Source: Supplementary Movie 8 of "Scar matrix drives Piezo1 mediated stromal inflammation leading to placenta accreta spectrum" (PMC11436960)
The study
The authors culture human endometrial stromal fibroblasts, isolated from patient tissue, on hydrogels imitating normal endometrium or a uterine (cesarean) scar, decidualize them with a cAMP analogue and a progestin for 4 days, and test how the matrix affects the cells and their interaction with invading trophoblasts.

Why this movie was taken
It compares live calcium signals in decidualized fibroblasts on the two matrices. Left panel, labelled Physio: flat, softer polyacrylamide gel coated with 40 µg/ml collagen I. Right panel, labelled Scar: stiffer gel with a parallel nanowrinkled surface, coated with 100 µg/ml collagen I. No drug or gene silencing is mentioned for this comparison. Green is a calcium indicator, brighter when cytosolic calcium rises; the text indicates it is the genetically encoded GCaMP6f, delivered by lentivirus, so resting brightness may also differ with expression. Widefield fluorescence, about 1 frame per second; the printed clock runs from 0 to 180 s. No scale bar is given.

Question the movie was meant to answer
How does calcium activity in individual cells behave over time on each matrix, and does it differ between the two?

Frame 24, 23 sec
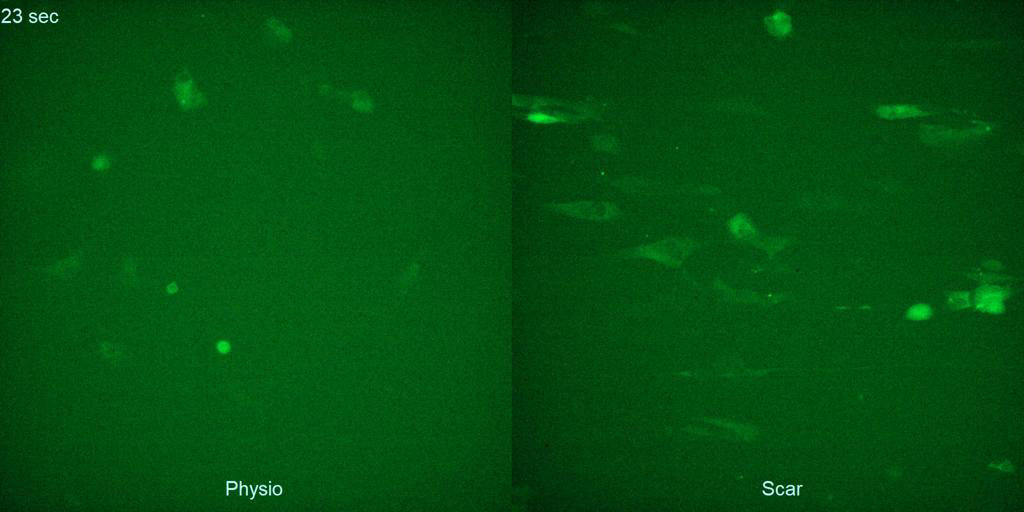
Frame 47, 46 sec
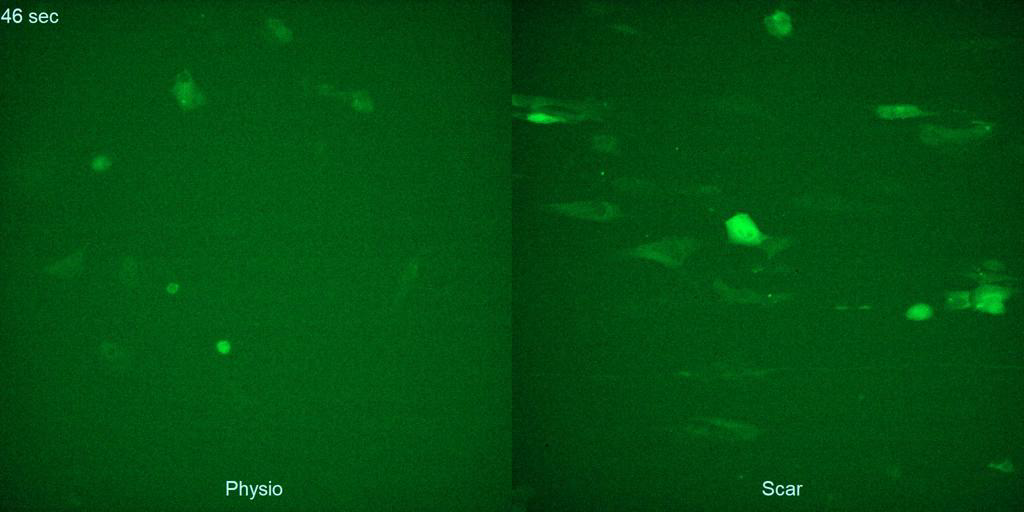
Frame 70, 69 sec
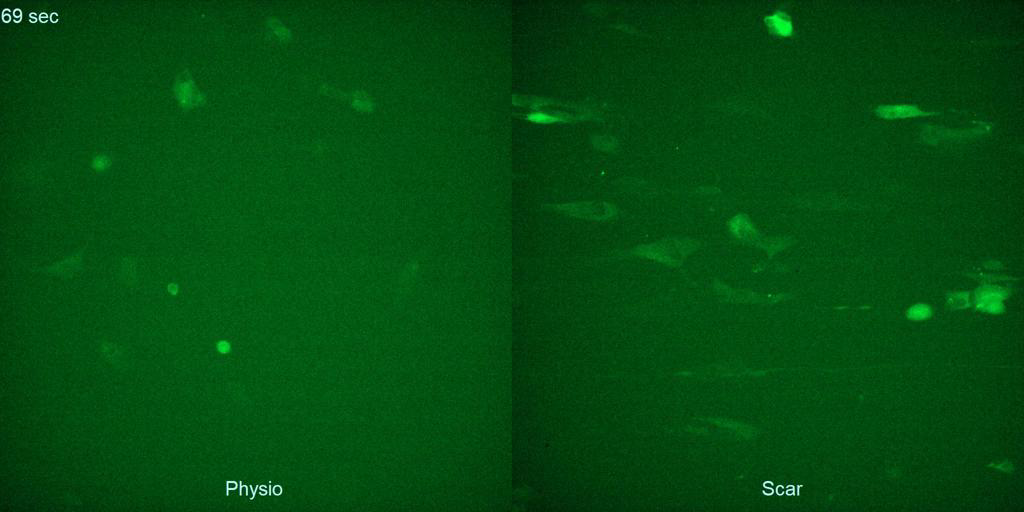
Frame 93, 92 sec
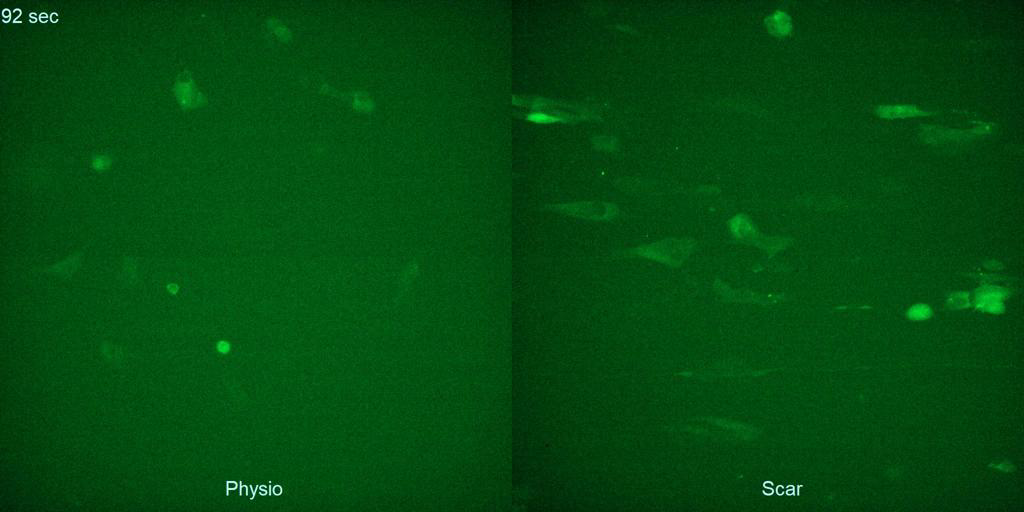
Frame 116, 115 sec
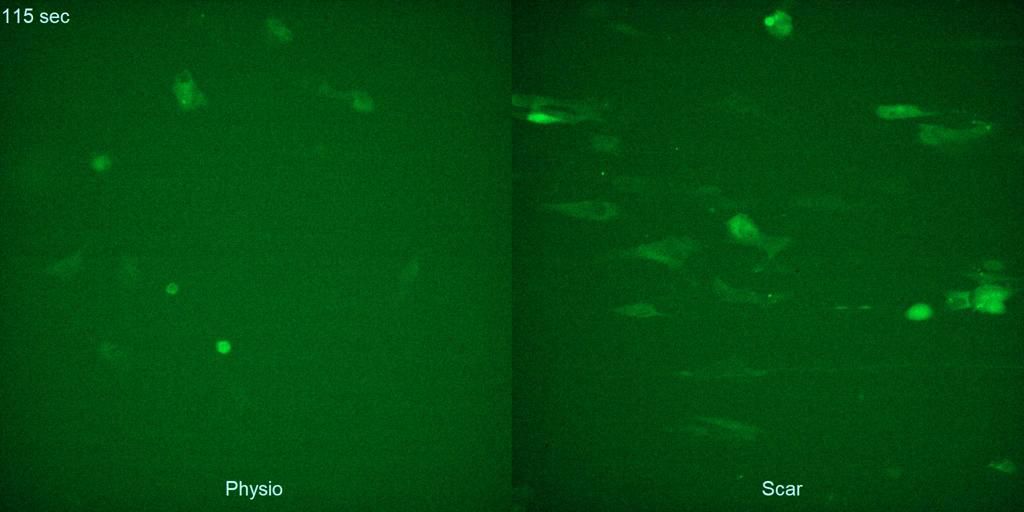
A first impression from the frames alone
Three decidualizing fibroblasts repeat calcium transients, each at its own near-constant interval and unsynchronised with the others. Seen: the spindle cell peaks at 17, 73 and 129 s and is rising again at 180 s. The polygonal cell peaks at 46, 109 and 172 s. The tapered cell peaks at 62 and 134 s. Intervals are therefore 56, 56 and about 51 s, then 63 and 63 s, then 72 s. Established: store refilling and IP3-receptor recovery impose refractory periods. Inference: each cell on Scar may have an intrinsic slow pacemaker rather than random firing, with a cell-specific setting. Two to four events per cell cannot exclude chance, and the fourth spindle event came early.

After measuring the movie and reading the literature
Some scar-grown fibroblasts pulse calcium near-regularly
On the scar-like gel two uterine fibroblasts in this movie flash with calcium at nearly even intervals of about 50 to 63 seconds, out of step with each other, while a third repeatedly active cell in the same field fires in irregular bursts.

What cannot be shown comes first. No recording exceeds three minutes, no train has more than three even intervals, and no test here touches mechanism. 'Pacemaker' and any cause (store refilling, receptor recovery, Piezo1 entry) remain untested.

What is seen: decidual fibroblasts on the scar-like gel fire discrete calcium spikes from a flat baseline. The first reader's times are right: polygonal cell 46, 109, 172 s; spindle 17, 73, 129 s and rising again at the end; tapered cell 62, 134 s. Half-rise intervals are 63.1 and 63.3 s; 56.4, 56.4 and 50.9 s; and one of 72.5 s. Frames do not drift or repeat and the cells are out of phase.

The claim of three regular cells must shrink to two. The tapered cell has one interval. Of the three Scar cells with at least three events, two are regular and one, at the top of the field, is bursty (CV 0.86). The other active regions, of eleven in all, fire once or twice. The spindle's last interval is about 10% short, and its values shift by up to 2-3 s depending on which end is read.

Is it chance? Within this field it could nearly be: simulated random cells with a dead time give one such regular cell in 11-52% of fields and two in 0.6-15%. The paper's Supplementary Fig. 5H adds six clean trains from other cells, four even and two looser, read by eye at about 5 s precision. Eight clean trains have mean CV 0.067, below random firing with a 15-45 s dead time (0.17-0.48, p<=0.0044). But I chose those trains as clean. Adding three irregular or bursting ones gives 0.19, inside the random range. Overall 6 of 11 trains are even. I put near-periodic firing in a minority of cells at 60%. A cell-specific period is weaker: p=0.026, or 0.054 without this movie's cells.

The other three calcium movies offer no usable train; two poorly segmented regions in movie 11 were uneven. Physio fired once here, so matrix dependence is untestable.

The paper reports more frequent, larger oscillations on Scar and plots these very cells, but the passages found do not measure regularity. Regular, stiffness-tuned calcium oscillations are known in myofibroblasts (PMC3653915), and stochastic theory allows regular spiking when intervals near the recovery time (PMC2917103). What remains new is only the cell type and matrix, in a few cells: a new case of a known kind.

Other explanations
(1) Random spiking with a long refractory time (stochastic IP3-receptor theory), about 25%. For: PMC2917103 gets regular spiking when intervals approach the refractory time, and irregular cells by the same mechanism; all 11 trains together have mean CV 0.19; the spindle alone is p=0.06 at R=35 s and 0.23 at R=45 s. Against: polygonal cell alone p<=0.01 up to R=45 s; 8 clean trains p<=0.0044. As R approaches the interval it merges with the preferred account. (2) Chance plus picking tidy cells, about 15%. For: in simulated fields of 11 active cells at least one has CV<=0.06 in 11-52% and two in 0.6-15%; claim excluded the bursty cell. Against: 4 of 6 further clean SI trains are even. (3) Imaging artefact, <1%: no drift, no repeated frames, different phases. (4) Shared external pacing or a field-wide wave, <3%: no common phase or period; coupling to unlabelled cells or cells outside the field not tested.

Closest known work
Nearest: PMC3653915 (opened): rat subcutaneous myofibroblasts show spontaneous regular Ca2+ oscillations, with the period of regular oscillations calculated, and stiffness raises frequency. Same: connective-tissue fibroblasts, stiffness, single-cell periodic calcium. Differs: myofibroblasts, no nanowrinkles, longer recording. What is left as new: seeing this in decidualized endometrial fibroblasts on a scar-like matrix, in a handful of cells. PMC2917103 (opened): astrocyte spikes, SD rising linearly with mean interval, regular near the refractory time. Same: regular and irregular cells under one condition. Differs: astrocytes and model. PMC8533133 (opened in part): adipose stem cells, slow spontaneous oscillations, interpeak interval; no regularity test in passages read. PMC4203723 (listing only): stretch starts Ca2+ oscillations in human MSCs. One search on endometrial stromal cells surfaced no interval analysis; that is a thin search.

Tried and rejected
Splice, drift and saturation checks: no artefact. Ramp before spikes: not convincing; absent in the spindle, marginal in the polygonal cell. Fixed initiation site: polygonal cell keeps a left-to-right lag of 0.5-1.2 s and tapered cell a lag of about 1.6 s in each event, but the spindle's right end goes from 0.5 s late to 2.1 and 2.8 s early, so its own interval depends on where it is read (right end 54.6, 56.1 s; left end 57.3, 56.7 s), which goes slightly against exact constancy. Movie 11 DMSO: some regions rise again 64-81 s later, two events each, over-segmented, cells touching: period and coupling cannot be judged. Movie 10 times in a check used a wrong frame time (0.30 s); the printed clock gives 0.2 s, so its interval is about 77 s.

